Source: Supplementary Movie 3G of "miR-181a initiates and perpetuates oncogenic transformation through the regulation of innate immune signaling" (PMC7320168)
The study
The authors stably overexpress the microRNA miR-181a in human fallopian tube secretory epithelial cells, the proposed cells of origin of most high grade serous ovarian cancers, and test what it does to growth, nuclei, cell division and the genome. The cells were immortalised with hTERT, TP53 knockdown and mutant CDK4 (R24C). Comparison lines carry a scrambled control microRNA, or miR-181a plus an inhibitor of it.

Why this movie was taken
It is part of the live imaging of mitosis and cytokinesis. It shows FT237 cells overexpressing miR-181a (pmiR-181a). Green is H2B-GFP, delivered by BacMam, a histone label that marks chromatin; cell outlines are not labelled. Single panel, GFP channel only; a separate movie shows the merge. Inverted fluorescence microscope, one image every 2 min; the printed clock (h:min:s) runs from 0 to about 5 h 14 min. Scale bar 25 µm.

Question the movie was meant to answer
How do the chromatin and nuclei of a miR-181a-overexpressing cell behave over time as the cell goes through division?

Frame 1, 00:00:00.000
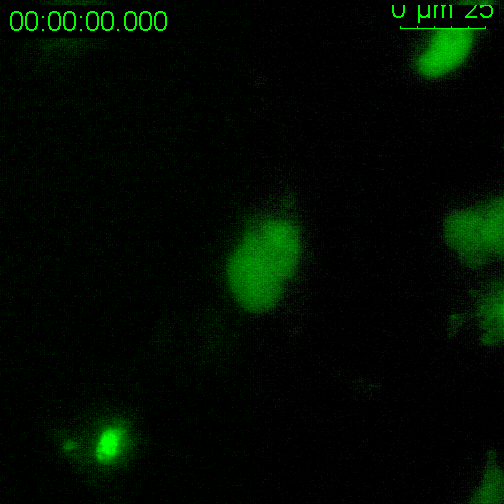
These are fallopian tube secretory epithelial cells, and the H2B-GFP built into their nucleosomes makes chromatin the only part of each cell we can follow. In a normal division the chromatin condenses, the chromosomes align on the spindle, sister chromatids separate, and a nuclear envelope, supported by lamins, re-forms around each set while cytokinesis splits the cytoplasm. TP53 knockdown and CDK4 R24C weaken the checkpoints that would normally arrest a cell after a faulty division, so nuclear errors can persist. The movie asks whether excess miR-181a disturbs this cycle.

At the start, the central cell is in interphase: its histone signal is diffuse and fills a broad nucleus about 20 by 28 µm, with a shallow indentation on one side and no resolved chromosomes. Near the edge of the field, another nucleus looks lobed. The faint patch beside a ragged glow there is probably not a micronucleus, because in the paired phase-contrast recording it coincides with a clump of dark granules at a cell margin. One cell stands apart: its chromatin is packed into a very bright body about 7 by 10 µm, with a small satellite. Phase contrast shows it shrunken, highly refractile and surrounded by blebs, so this is probably the condensed, fragmenting chromatin of a dying cell and not a mitotic plate.

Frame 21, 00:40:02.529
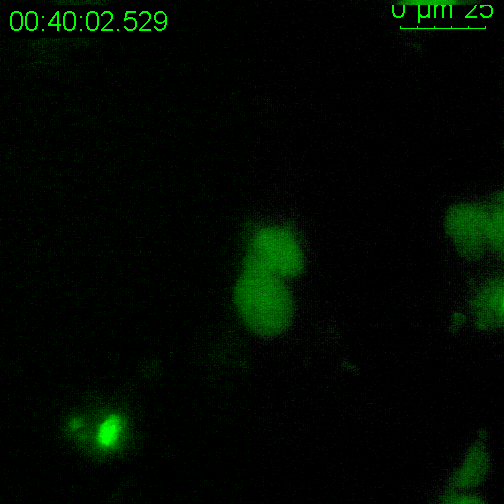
The central cell remains in interphase while its nucleus is drawn into two lobes. The shallow indentation deepens gradually into a cleft, and the nucleus lengthens from about 28 to 33 µm, mainly because the lower lobe advances while the upper one barely shifts. H2B stays diffuse in both lobes, with no condensation or metaphase plate, so this is not chromosome segregation. Cytoskeletal forces, perhaps during migration, are probably bending a compliant nuclear envelope, and a weakened lamina would make that easier. Alternatively, two overlapping nuclei left by an earlier failed cytokinesis may be sliding apart; the lobes still look joined at a broad neck, but blur prevents a decision.

The isolated cell's chromatin remains one compact, very bright body with its satellite. In the paired phase-contrast recording its remnants round up into large, refractile blebs over these 40 minutes, which supports cell death with pyknotic chromatin and argues against mitotic arrest. A neighbouring nucleus moves almost out of the field, showing that these cells or their nuclei are motile.

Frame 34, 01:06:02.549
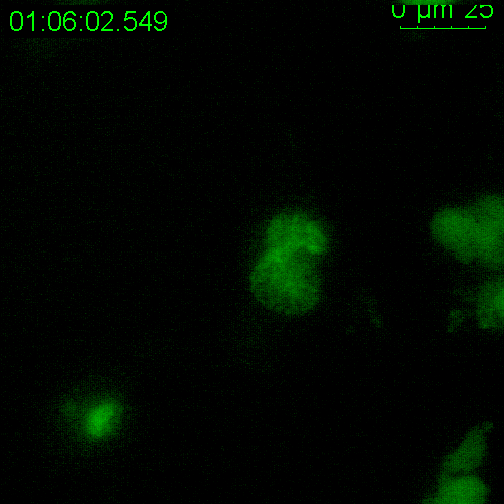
The central cell is probably leaving interphase and entering prophase, with its nucleus still misshapen. Its H2B, smooth until about 52 min, turns mottled by 58 min, and by 66 min forms coarse strands and denser patches. This is the pattern expected when cyclin B-CDK1 activates condensins and chromatin begins to compact. No separate chromosomes or plate are visible, and the nuclear border is still defined, so the envelope has probably not broken down.

Between 62 and 66 min the nucleus shifts about 7 µm and shortens from about 34 to 30 µm, while the cleft becomes a hooked notch. Mitotic retraction is the likely cause: in the paired phase-contrast recording the long cell pulls in its ends at this time but has not yet rounded. The lobes stay joined and stop lengthening, which weakens the idea of two nuclei sliding apart.

The isolated cell is probably lysing. Its chromatin loses about a third of its peak H2B signal and spreads slightly between 62 and 66 min, just as its body balloons and loses refractility in phase contrast, while other nuclei keep their brightness. Rupture of a dying cell, with chromatin loosening or H2B leaking, explains this better than defocus alone.

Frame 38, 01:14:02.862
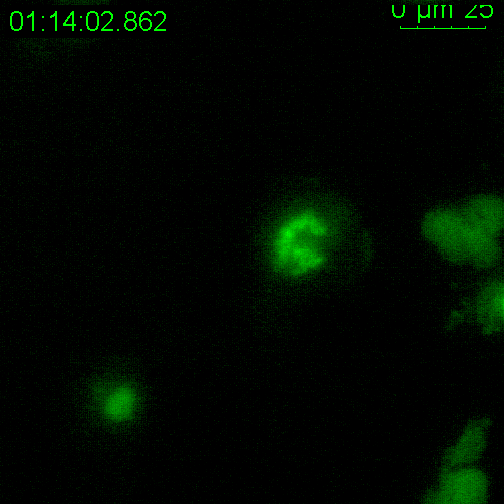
The central cell has probably passed from prophase into prometaphase, which confirms the earlier reading of mitotic entry. Its chromatin contracts quickly at first, from about 31 µm long at 66 min to about 22 µm by 70 min, then settles near 20 by 15 µm. H2B brightens into thick, clumped arms as condensin activity packs the chromosomes. The smooth nuclear border is lost by about 72 min, so the envelope has probably broken down.

The chromosomes now form a horseshoe that opens on the side of the former notch. In other human cells, early prometaphase chromosomes form a ring around the nascent spindle, so the hollow probably holds spindle microtubules; the notch may have housed the centrosomes. A faint round halo, clearest at 74 min, probably reveals unbound H2B-GFP in a rounded cytoplasm. No metaphase plate has formed.

The isolated cell drifts about 7 µm with its chromatin still compact and undivided; its satellite is no longer distinct.

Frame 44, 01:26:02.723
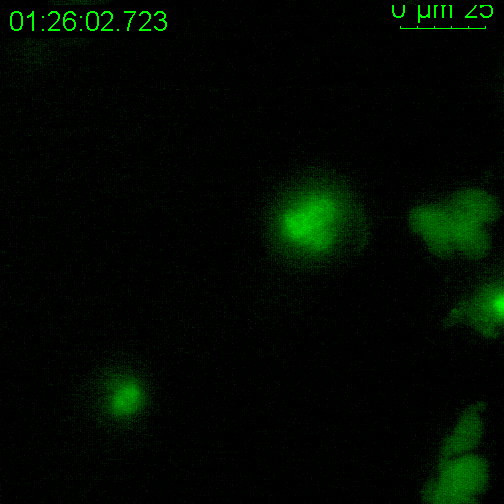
The central cell is still in prometaphase, gathering its chromosomes without yet aligning them. The horseshoe's hollow narrows by 76 min and fills by about 78 min, leaving a roughly 17 µm lobed mass. Kinetochores capturing spindle microtubules and drawing chromosomes inward would probably produce this closure. From about 80 min the mass looks blunt and three-cornered, with no narrow plate or anaphase separation. This could be a tilted or incomplete plate, or chromosomes on a multipolar spindle. Increasing blur, probably because the rounded cell has risen from focus, prevents a choice. About 14 minutes after the apparent loss of the nuclear border, the absence of a plate is not evidence of delay; human cells often need longer.

The neighbouring nucleus shifts inward by about 4 µm, showing three broad lobes with diffuse H2B, so an interphase nucleus here can also be markedly misshapen. The isolated cell's chromatin stays compact and undivided, as expected of pyknotic remains.

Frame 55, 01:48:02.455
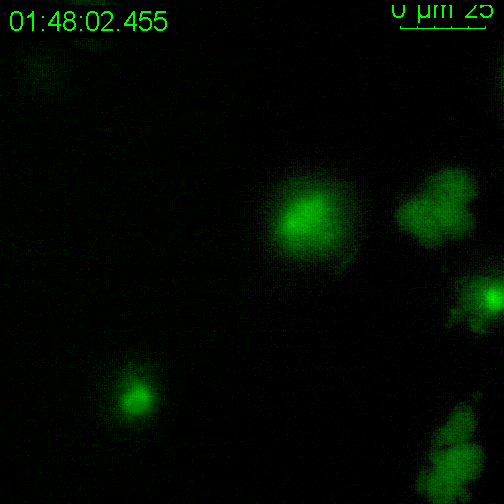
The central cell stays in mitosis, about 36 minutes after its nuclear border was lost, without reaching anaphase. By 90 min its chromosomes show a denser band roughly 15 µm long, with a dimmer shoulder on one side, and this arrangement persists as the blur deepens. The band may be a partly formed or tilted metaphase plate, and the shoulder chromosomes still off it or a third arm on a multipolar spindle; spindle poles are unlabelled. Unattached kinetochores would keep the spindle checkpoint inhibiting APC/C, preserving cohesion and cyclin B. The wait is not yet clearly abnormal.

The neighbouring interphase nucleus travels about 6 µm while its outline softens into three rounded lobes. It therefore deforms as it moves, yet its multilobed form persists, suggesting a stable defect.

At the field's edge, a compact, intense body inside a ragged glow comes further into view. The paired phase-contrast recording shows it as very refractile, knobbly debris, so it is probably the remains of a dead cell, and the ragged fringe at least partly coincides with granules rather than forming a nucleus. The isolated cell's remains stay compact.

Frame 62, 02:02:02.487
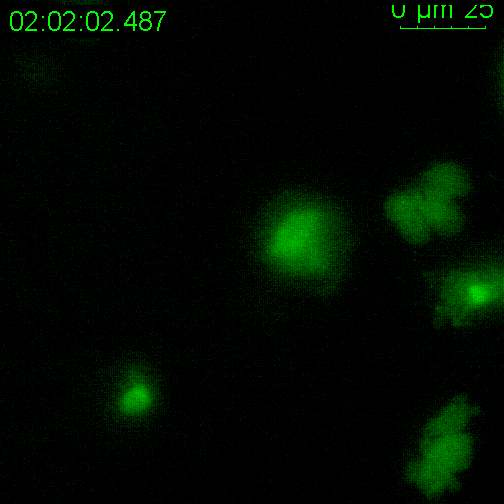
The central cell remains in mitosis without anaphase, about 50 minutes after its nuclear border was lost. Its dense chromosome band turns steeper by about 116 min, then gives way by 120–122 min to a broader, three-cornered mass roughly 17–20 µm across. A turning spindle could re-present a tilted plate this way, but the return of the shape seen near 80 min modestly favours a multipolar spindle or chromosomes still off the plate. Blur prevents a choice. The wait now looks long: a scrambled-microRNA control cell of this line, filmed with a nuclear GFP reporter, goes from loss of its nuclear signal to furrowing in about 32 minutes. If some kinetochores remain unattached, the spindle checkpoint would explain the delay. In other human cells, multipolar mitoses held at metaphase for 91 minutes on average, against 34 for bipolar ones (PMC2289843).

The three-lobed interphase nucleus shifts about 3 µm while its clefts sharpen, so the softening noted earlier was temporary and its lobulation is persistent. The intense body near the edge and the ragged glow beside it move together, as debris from one dead cell would. The isolated remains barely move.

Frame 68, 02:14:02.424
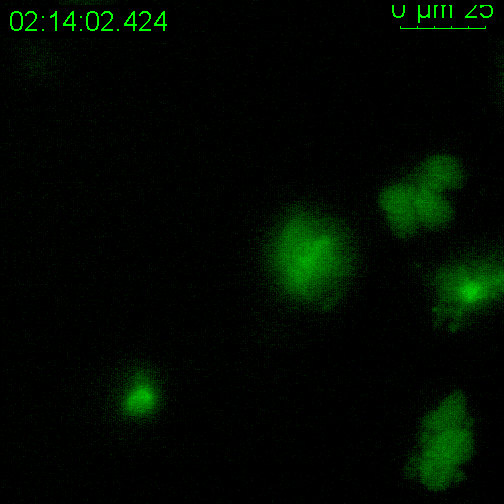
The central cell is still in mitosis about 62 minutes after its nuclear border was lost, and its chromosomes are changing arrangement. The three-cornered mass holds until about 130 min, spreads and rounds by 132 min, then at 134 min shows a narrow oblique arm meeting a broader, dimmer one, roughly a Y. Plates meeting at an angle are what a multipolar spindle would produce, as each pair of poles aligns its own chromosomes, so this modestly strengthens that reading. Very early anaphase, or a tilted plate turning as focus shifts, could look similar. The lower peak brightness could mean spreading chromosomes or defocus, and no separated chromatid sets are visible, so anaphase cannot yet be called; the paired phase-contrast recording shows the cell still round, with no furrow.

The three-lobed interphase nucleus shifts about 2–3 µm while the cleft between two lobes deepens, though the lobes still appear joined. Migration forces on a soft envelope are probably accentuating an existing defect. The isolated dead cell's chromatin remains compact.

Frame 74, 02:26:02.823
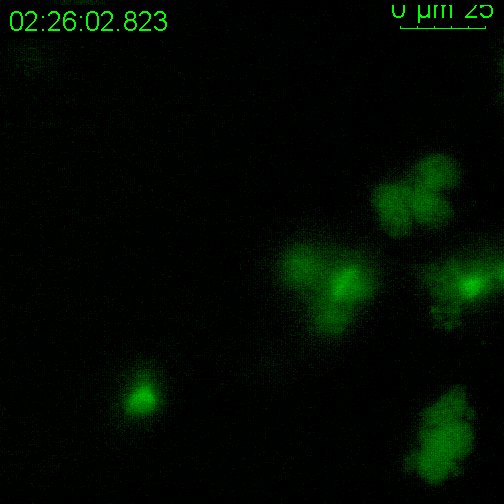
The central cell enters anaphase about 64 minutes after its nuclear border was lost, and its chromosomes separate into three masses. By 136–138 min one mass pulls away from the bright oblique bar, reaching about 17 µm from it by 140 min. At first this could pass for bipolar anaphase. From 142 min, however, the bar broadens and shortens, and by 144–146 min a dimmer third mass lies about 12 µm from the brightest one. The paired phase-contrast recording shows the cytoplasm following: a furrow sets off the solitary mass by 140 min, and a third lobe pushes out with the third mass by 144–146 min. This is strong evidence for a tripolar division, although spindle poles are unlabelled.

Separase cleaving cohesin normally frees the chromatids, and three poles would draw them apart unequally. In other human cells, multipolar anaphase often starts with checkpoint proteins still on the centromeres and sister separation unsynchronised (PMC2289843), so its onset need not mean that every kinetochore was attached. Extra centrosomes or split poles could create such a spindle.

The three-lobed nucleus stays in interphase, and the isolated dead cell's chromatin remains compact.

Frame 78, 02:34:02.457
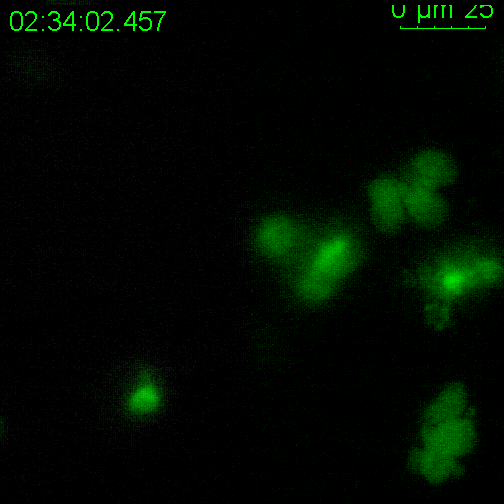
The central cell is passing through late anaphase or early telophase and is dividing its cytoplasm in three. One mass keeps moving away, from about 15 to 18 µm from the brightest mass, and becomes rounder as the haze between them thins. The other two stay about 10 µm apart and, by 152–154 min, look like one continuous oblique body. Chromatin alone would also fit a tilted bipolar anaphase with one stretched set, but the paired phase-contrast recording shows the lower of these masses inside its own lobe, outlined by 150 min. The continuity is therefore probably overlap or a narrow link between neighbouring daughters whose poles lie close together, and the tripolar reading is strengthened. The solitary and upper lobes still share a broad junction.

The whole group shifts roughly 10 µm while the isolated dead cell barely moves. Rounded cells adhere weakly, and the blebs that phase contrast shows at the surface suggest strong cortical contraction, so the dividing cell may be pushed as it furrows.

The three-lobed nucleus remains in interphase, but the cleft isolating one lobe deepens, leaving only a faint, narrow connection.

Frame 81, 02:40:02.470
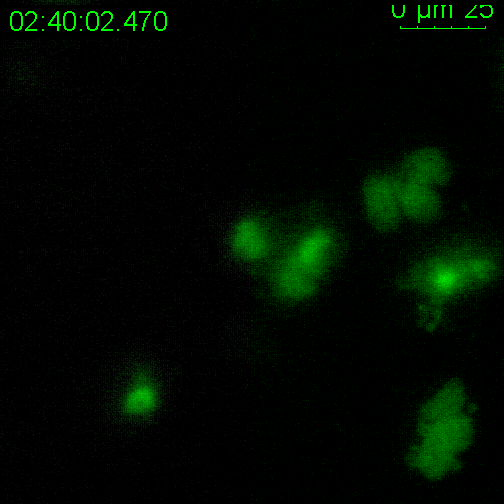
The central cell has probably finished pulling its chromatin apart and is passing from late anaphase into telophase, about 88 minutes after its nuclear border was lost. The solitary mass is about 18–19 µm from the brightest one, nearly the same as before, so separation has nearly stopped. As CDK1 activity falls, its spindle would stop elongating and envelope membrane would begin to coat the chromatin, though neither is labelled.

The other two masses stay close together within one oblique body roughly 23 µm long. In the paired phase-contrast recording the cell has become a three-lobed cluster with one chromatin mass in each lobe, so these are probably two neighbouring sets from a tripolar anaphase rather than one stretched set. The clefts between lobes show that furrows have formed; whether any daughter is fully cut off is not resolved. The solitary mass brightens and looks briefly notched, perhaps because it is coming into focus.

The group moves about 6 µm, more than its neighbours, so the dividing cell is still relocating. The three-lobed interphase nucleus and the isolated dead chromatin are essentially unchanged.

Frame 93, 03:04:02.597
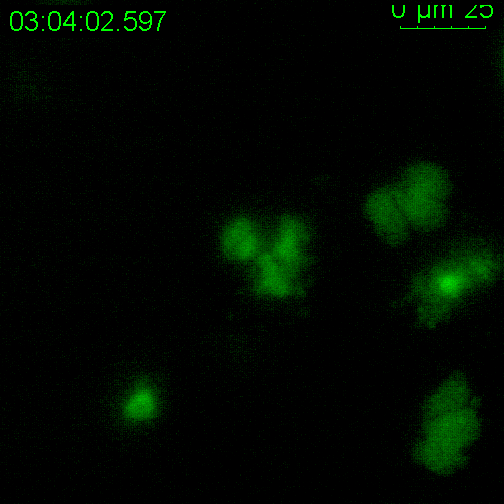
The central cell's three daughters are probably in late telophase or early G1, rebuilding nuclei around unevenly shaped chromatin. About 48 minutes after the likely anaphase onset, H2B is dimmer and more evenly spread, and the solitary mass is slightly broader, as expected when condensin activity falls and re-forming nuclei swell. By about 172 min a cleft divides the oblique body into two lobes about 10 µm apart, and the paired phase-contrast recording places the lower one in a rounded cell with its own outline. This strengthens the tripolar reading and makes one deeply lobed nucleus unlikely.

The pair moves back toward the solitary mass, narrowing the gap from about 18 to 12 µm, and the lower lobe points a short arm toward it. With cell outlines still distinct, spindle disassembly and the re-spreading that phase contrast shows starting at the cluster's edge explain this better than fusion into one cytoplasm. The arm may be a nuclear protrusion or bridge remnant.

The neighbouring interphase nucleus's two joined lobes merge in outline, while a narrow cleft still marks off the third. The isolated chromatin remains compact.

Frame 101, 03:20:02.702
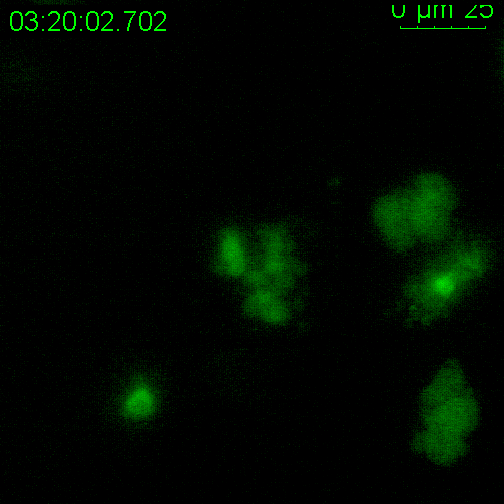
The three daughters' chromatin is probably in early G1, about 64 minutes after likely anaphase onset, and the nuclei are being displaced as the cells flatten. The lower nucleus moves steadily away from the upper one, widening their spacing from about 10 to 12 µm between centres, while dimmer patches of H2B remain between them. Separation this late cannot be anaphase; the paired phase-contrast recording shows all three daughters spreading, with the lower one still enclosed by its own curved border, so cell re-spreading probably carries the nuclei apart. Most of the patches lie beyond that border, toward the upper daughter, and could be lobes of its very irregular nucleus, small nuclei around stray chromosomes or a chromatin bridge; haze prevents a choice.

The solitary mass narrows and lengthens to about 9 by 15 µm, probably by nuclear deformation or rotation as its cell spreads.

In the neighbouring three-lobed nucleus, the cleft fills in, so its lobes have not split apart; they may be flexing or overlapping. The isolated chromatin remains compact.

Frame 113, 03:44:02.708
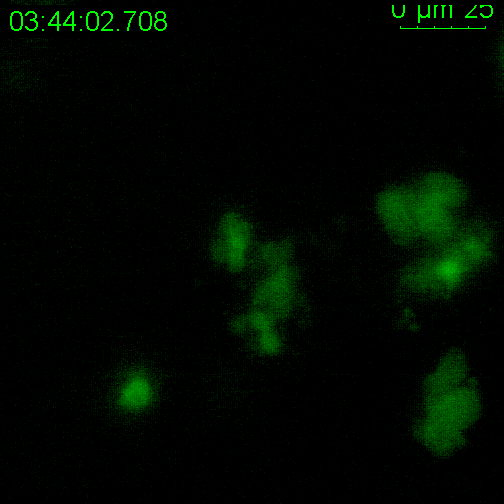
The daughters are probably settling into G1, about 88 minutes after likely anaphase onset, but their nuclei are not rounding up. The patches between the upper and lower nuclei blend into a smoother, irregular body, as expected if decondensing chromatin fills one lobulated nucleus or several touching ones. The lower nucleus keeps moving outward and narrows into a bent, forked tail whose far end is about 29 µm from the solitary mass compared with 19 µm earlier. The paired phase-contrast recording shows a border running between the tail and the irregular body, so these are probably nuclei of neighbouring cells, and the tail is drawn out as its own cell spreads. A thin chromatin bridge could still cross that border. A border also separates the solitary nucleus's cell, which supports three-way cytokinesis.

The dead-cell debris near the field's edge moves about 4 µm away from a cluster of faint specks, which becomes clearly separate. The specks lie on dark granules in phase contrast, so they are probably granules or debris, not micronuclei.

The three-lobed nucleus's cleft partly reopens, supporting flexing rather than fusion of its lobes. The isolated chromatin stays compact.

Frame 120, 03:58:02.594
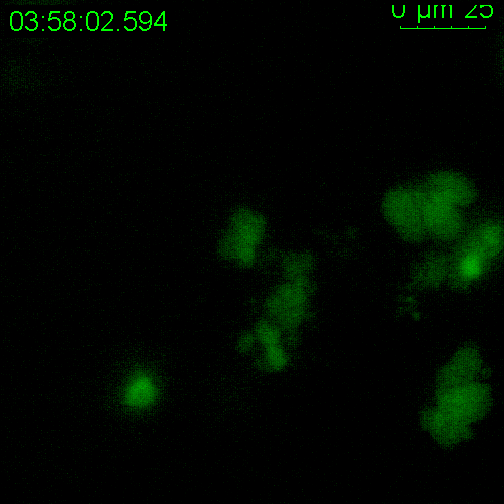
The daughters, probably in G1 about 102 minutes after likely anaphase onset, are decondensing their chromatin but still not resolving it into smooth nuclei. The solitary nucleus becomes dimmer, more even and slightly broader, as expected of swelling. The irregular nucleus moves away from it, and the tip of the forked tail ends roughly 5 µm farther off. The paired phase-contrast recording shows three spreading cells with borders between them, so the nuclei part because separate daughters crawl away from one another, not because nuclei shift within one cytoplasm.

In the lower daughter, the fork's smaller prong now looks like a rounded patch, about 4 µm across, with a dim gap beside the beaded tail. It lies inside the same cell and could be a micronucleus formed around a missegregated chromosome, or a bleb on a thin neck.

The intense debris near the edge moves away with only part of its ragged glow, leaving a faint, grainy patch on granules behind; this is not a nucleus splitting. The three-lobed nucleus keeps its clefts, and the isolated chromatin remains compact.

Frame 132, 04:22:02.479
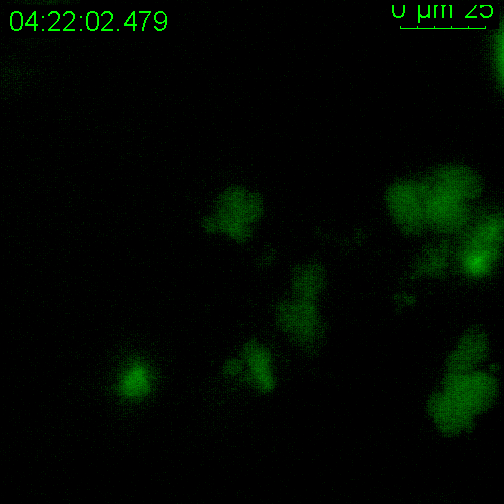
The three daughters' nuclei are now well separated, probably in G1 about 126 minutes after likely anaphase onset. The tailed nucleus pulls free of the irregular one, with a clear gap by about 254 min, and their centres end roughly 22 µm apart, up from about 15 µm. The solitary nucleus also moves away from the irregular one, from about 22 to 34 µm. The paired phase-contrast recording shows each nucleus in its own spread cell, with a bright border between the lower two, so movement in three directions is three daughter cells crawling apart. One lobed nucleus or a spreading multinucleate cell no longer fits.

The small rounded patch travels with the tailed nucleus, inside the same cell, yet stays apart from it, favouring a micronucleus over a bleb. A fainter speck remains between the solitary and irregular nuclei, among granules along the cell margins, so it need not be chromatin. The solitary nucleus develops a side lobe, so its envelope is still not smooth.

The three-lobed nucleus and isolated compact chromatin change little.

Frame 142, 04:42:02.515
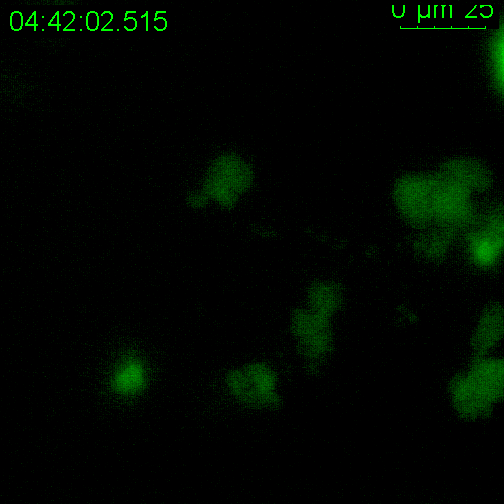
The three daughter cells, probably in G1 about 146 minutes after likely anaphase onset, keep dispersing. The solitary nucleus travels about 10 µm outward and the irregular one several micrometres the opposite way, widening their gap from about 34 to 48 µm, while the irregular and tailed nuclei end about 26 µm apart, up from 22. In the paired phase-contrast recording the solitary nucleus's cell has retracted its trailing edge clear of the others, and a bright border still divides the other two, so cytokinesis has partitioned all three nuclei. Very fine intercellular bridges would escape this view.

The tailed nucleus shortens into a broader, uneven body, mostly by about 276 min, as if pulling on a soft envelope has relaxed. Its small patch now abuts it, so my preference for a micronucleus over a bleb weakens. The solitary nucleus carries its side lobe along. The faint speck nearby shifts the same way but sits on dark granules at the cell's trailing edge, so it is probably debris or granules rather than missegregated chromatin.

The three-lobed interphase nucleus stays near the field's edge, while another lobed nucleus closer to that edge moves outward with its elongated lobe held by a faint, narrow connection. The isolated dead chromatin stays compact.

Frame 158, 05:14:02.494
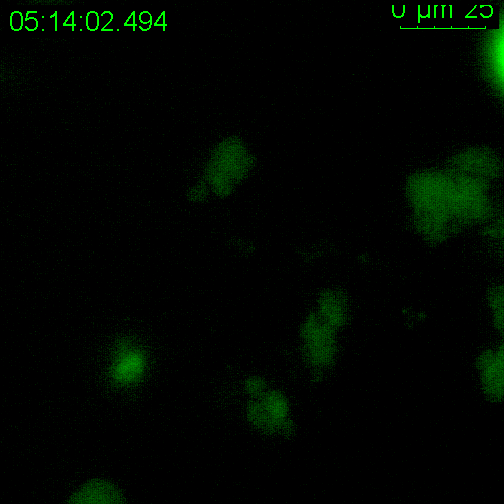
The three daughter cells, probably in G1 about 178 minutes after likely anaphase onset, keep misshapen interphase nuclei as they drift apart. The formerly tailed nucleus moves about 9 µm outward, and a patch roughly 5 µm across stands out on its trailing side, touching it: a bleb or a micronucleus. The irregular nucleus shows a deepening cleft between its lobes, while the solitary one keeps its side lobe. Persistent lobulation this long after mitosis suggests faulty nuclear reassembly or a weak lamina, rather than a passing telophase shape; the two daughters of a scrambled-control cell have compact, oval nuclei well before this stage. The paired phase-contrast recording still shows three bordered cells, so tripolar division with three-way cytokinesis is well supported, though spindle poles were never visible and daughters can rejoin late, as another miR-181a cell of this line does about two hours after furrowing.

The faint speck moves away from the solitary nucleus and stays in a row of granules between cells, which again argues against missegregated chromatin.

A smoother nucleus enters late, showing that not every nucleus here is visibly lobed. The dead-cell debris leaves the field, and the isolated, lysed cell's chromatin never divides.

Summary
H2B-GFP follows chromatin as a fallopian tube secretory cell divides into three; spindle and envelope are unlabelled, but the paired phase-contrast recording of this field shows cell borders. The central cell began in interphase with an indented nucleus, whose cleft deepened by 40 min. Chromatin became mottled from 58 min, and the nuclear border was lost by about 72 min as the cell rounded, probably through envelope breakdown. A horseshoe of chromosomes then became a three-cornered mass with no clear flat plate. Anaphase began near 136 min, after about 64 min, a wait that would fit spindle checkpoint signalling. One furrow showed by 140 min; three chromatin masses and a third cell lobe appeared by 144–146 min. Two masses stayed close or overlapping in projection, but in neighbouring cells. From about 184 min the chromatin dimmed and spread, as expected on entering G1. By 314 min three daughter cells, each with an uneven nucleus, lay widely apart, one with a touching patch. TP53 knockdown and CDK4 R24C would probably help such progeny keep cycling, but that was not tested here.

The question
The movie, read with its phase-contrast pair, answers this for one cell. In this miR-181a-overexpressing cell, a notched nucleus entered mitosis, its chromosomes did not form a clear single plate, and its chromatin went into three daughter cells whose nuclei stayed irregular for about three hours. The frame at 0 min shows the starting nucleus, 86 min the three-cornered mass, 146 min the three masses, 224 min the ragged re-forming nuclei and 314 min the three dispersed nuclei. A scrambled-control cell, filmed with a different nuclear reporter, furrowed about 32 min after its nuclear signal dispersed and gave two compact, oval nuclei. Spindle poles, micronuclei and final abscission remain unresolved. One cell of each kind cannot show that miR-181a caused this, and loss of p53 alone raises multipolar mitosis in some tetraploid cells by impairing centrosome clustering (PMC3208627).

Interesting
1. The nuclear cleft preceded mitosis, and the chromosome horseshoe later opened on the same side. Centrosomes, perhaps extra ones, may sit in the notch and shape both the nucleus and the early spindle. I am moderately sure of the alignment and unsure of the cause. Imaging centrin and tubulin with H2B, from interphase onward, would test it.

2. Mitosis lasted about 64 min before a three-way anaphase, roughly twice the control cell's time. In other human cells multipolar mitoses also wait longer, switch polarity and can begin anaphase with checkpoint proteins still on centromeres (PMC2289843). The changing three-cornered mass fits this; a single cell and blur limit it. Tubulin, MAD2 and DNA content per daughter would show whether the checkpoint was satisfied or bypassed.

3. A neighbouring three-lobed interphase nucleus flexed for hours while its clefts opened and closed, without dividing. Its envelope may be soft, or it may have inherited its shape, or several nuclei, from an earlier faulty mitosis. I am confident of the persistent lobulation, less so of a single continuous nucleus. Confocal lamin imaging, lineage tracking, and restoring lamina or relaxing actomyosin would test this.

